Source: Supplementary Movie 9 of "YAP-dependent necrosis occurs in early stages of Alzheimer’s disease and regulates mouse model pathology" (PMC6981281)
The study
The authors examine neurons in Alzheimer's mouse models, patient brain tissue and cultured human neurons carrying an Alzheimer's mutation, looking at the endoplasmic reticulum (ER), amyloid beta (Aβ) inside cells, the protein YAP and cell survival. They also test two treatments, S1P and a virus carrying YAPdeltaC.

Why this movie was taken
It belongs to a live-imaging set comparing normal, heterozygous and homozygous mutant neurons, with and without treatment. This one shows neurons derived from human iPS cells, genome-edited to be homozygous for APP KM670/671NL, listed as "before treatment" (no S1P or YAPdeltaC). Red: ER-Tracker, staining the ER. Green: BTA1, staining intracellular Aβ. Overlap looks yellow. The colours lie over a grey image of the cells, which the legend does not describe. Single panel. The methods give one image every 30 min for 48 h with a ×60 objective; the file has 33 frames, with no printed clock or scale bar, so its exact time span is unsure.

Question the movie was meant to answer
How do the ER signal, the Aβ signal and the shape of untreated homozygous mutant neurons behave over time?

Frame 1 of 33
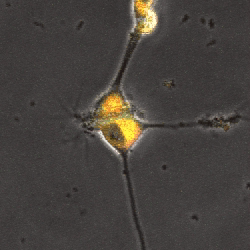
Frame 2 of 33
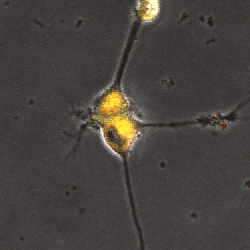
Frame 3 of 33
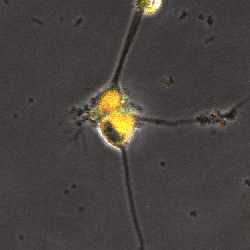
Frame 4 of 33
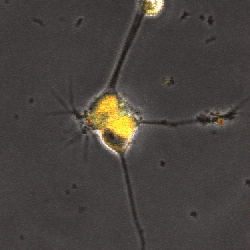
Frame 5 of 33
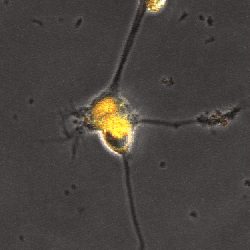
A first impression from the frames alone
The presumed nucleus travels one way around the soma and ends on the flank where the balloon later emerges. Seen: the dark oval lies on the outer/lower side in frames 1-4, at the lower pole in 5-7, and on the side-neurite flank from 8-12. The dense ER-Tracker/BTA1 mass moves the opposite way, from beside the side neurite to the top and then to the outer side. The notes describe each step as cytoplasmic rearrangement but not the net orbit. The balloon appears on the same flank at frame 17. Inference: the soma interior rotates, or the nucleus is displaced to the cortex, before failure; the cortex beside a peripheral nucleus with little ER might be the weak point. The oval could instead be a label-free vacuole that becomes the balloon, which would change when ballooning begins.

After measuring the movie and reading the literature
Nucleus swings half-way round before a neuron balloons
In one mutant neuron the presumed nucleus and the stained mass beside it turned together through almost half a circle before a balloon appeared on the nuclear side, but a treated neuron also turned with no balloon seen and two others ballooned with no turn seen, so the turn is not shown to be a warning sign.

The oval's identity and the cause of its turn are untested: this movie has no nuclear dye, no z-stack and no perturbation. The link from turn to balloon could be checked in other movies and was not supported.

What is seen, in one cell: two touching cell bodies, the lower holding a label-poor oval beside a dense ER-Tracker/BTA1 mass. With jitter removed, the direction from mass to oval goes from -155 degrees in frame 1, through -85 in frame 5, to -13 in frame 11 and about +6 to +9 in frames 13-15. A second segmentation agrees on the course to frame 11 but differs in frames 12-13, and the hole fades after 13, so the last stretch is weak. The lower neurite root hardly moves. At the stated 30 min per frame this is about 160 degrees in six to seven hours; the file has no clock.

The reader's 'opposite way' needs correcting: both structures turn counter-clockwise, as one unit. The oval is probably the nucleus, with a thin labelled rim like label-poor nuclei elsewhere; this is inference.

A turn appears in 2 of 4 readable cells. In Movie 15 (homozygous, YAPdeltaC) the mass goes from above the nucleus through right and below to left, with no balloon seen. That track is back-and-forth before frame 9, has outliers later, and one cell appears to divide in frame 29, so cell identity and maturity are uncertain. In Movie 4 a neuron with a NucRed-marked nucleus balloons although its BTA1-to-nucleus direction stayed within 129-150 degrees; Movie 8 shows ballooning without an obvious turn. So 1 of 3 readable ballooning cells turned.

The balloon lies on the nuclear side, opposite the dense mass, in 2 of 3 readable cells: Movie 9, about 30 degrees off by eye, and Movie 4. In Movie 3 it lies about 90 degrees from the ER mass. A neighbour blocks part of the perimeter in Movie 9, so chance is not excluded.

The vacuole rival stays open. A dark pocket persists inside while the balloon appears outside, and nucleus and balloon are separate in Movies 3 and 4; but the hole fades as the balloon forms, and Fig. 10b marks ballooning on that flank at 270 min.

Fig. 10b prints this cell, so the oval's positions are visible; passages read do not mention the turn. The Supplementary Information and Peer Review File were not opened. Only the source paper was opened; related motor papers were seen as abstract openings.

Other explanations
1. Nuclear displacement sets a weak point and the balloon site. About 8%. For: balloon on the nuclear side opposite the dense mass in 2 of 3 readable cells (Movies 9, 4). Against: Movie 3 about 90 degrees off; Movie 9 about 30 degrees off, with a neighbour blocking part of the perimeter; Movie 4 balloons with no prior turn (129-150 degrees, frames 20-48).

2. The oval is a vacuole that becomes the balloon. About 17%. For: no nuclear dye; the hole shrinks and fades just as the balloon appears; Fig. 10b marks ballooning on that flank at 270 min, while the oval is still visible. Against: a dark pocket remains inside in frames 13-15 and the balloon lies outside and below it; nucleus and balloon are separate bodies in Movies 3 and 4.

3. The lower cell body rolls, or the mass slides round a slower nucleus. About 14%. Against: fixed neurite root; the hole itself moves more than 10 px.

4. Drift, focus or display artefact. About 1%.

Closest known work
Nearest paper opened: PMC6981281 (the source). Same cell, same balloon, oval visible in Fig. 10b. Left over: the measured co-rotation (about 160 degrees) and its mismatch with ballooning across movies.

Not opened, seen only as abstract openings in searches:
PMC11310688: Nesprin-2, kinesin-1 and dynein move the nucleus in migrating granule neurons; related kind of movement, but translation in healthy mouse neurons.
PMC2850381: motors at nuclear pores set nucleus-centrosome position in dividing cells.
PMC5341362: TRIAD necrosis in Huntington's disease; same death type, no nuclear geometry in the part shown.

Nuclear rotation in cultured cells is recalled as established knowledge; no paper showing it directly was found or opened, so 'known kind' rests on that recall.

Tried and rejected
Whole-field drift: registered and rejected (one patch in a check contained a moving cell and was discarded). The threshold oval segmentation spilled along the cell edge in frames 12-20, giving +20 to +46 in frames 12-14; hole-filling was preferred but fails at frame 14. Automatic balloon circle fit rejected as unstable. Opposite rotation of mass and oval rejected. A turn-to-balloon link is not supported by Movies 4, 8 and 15. Movie 3 not used for the turn: cells move too far between frames 2 and 4. Movie 8 judged by eye only. A further literature search was refused because the call budget was spent.

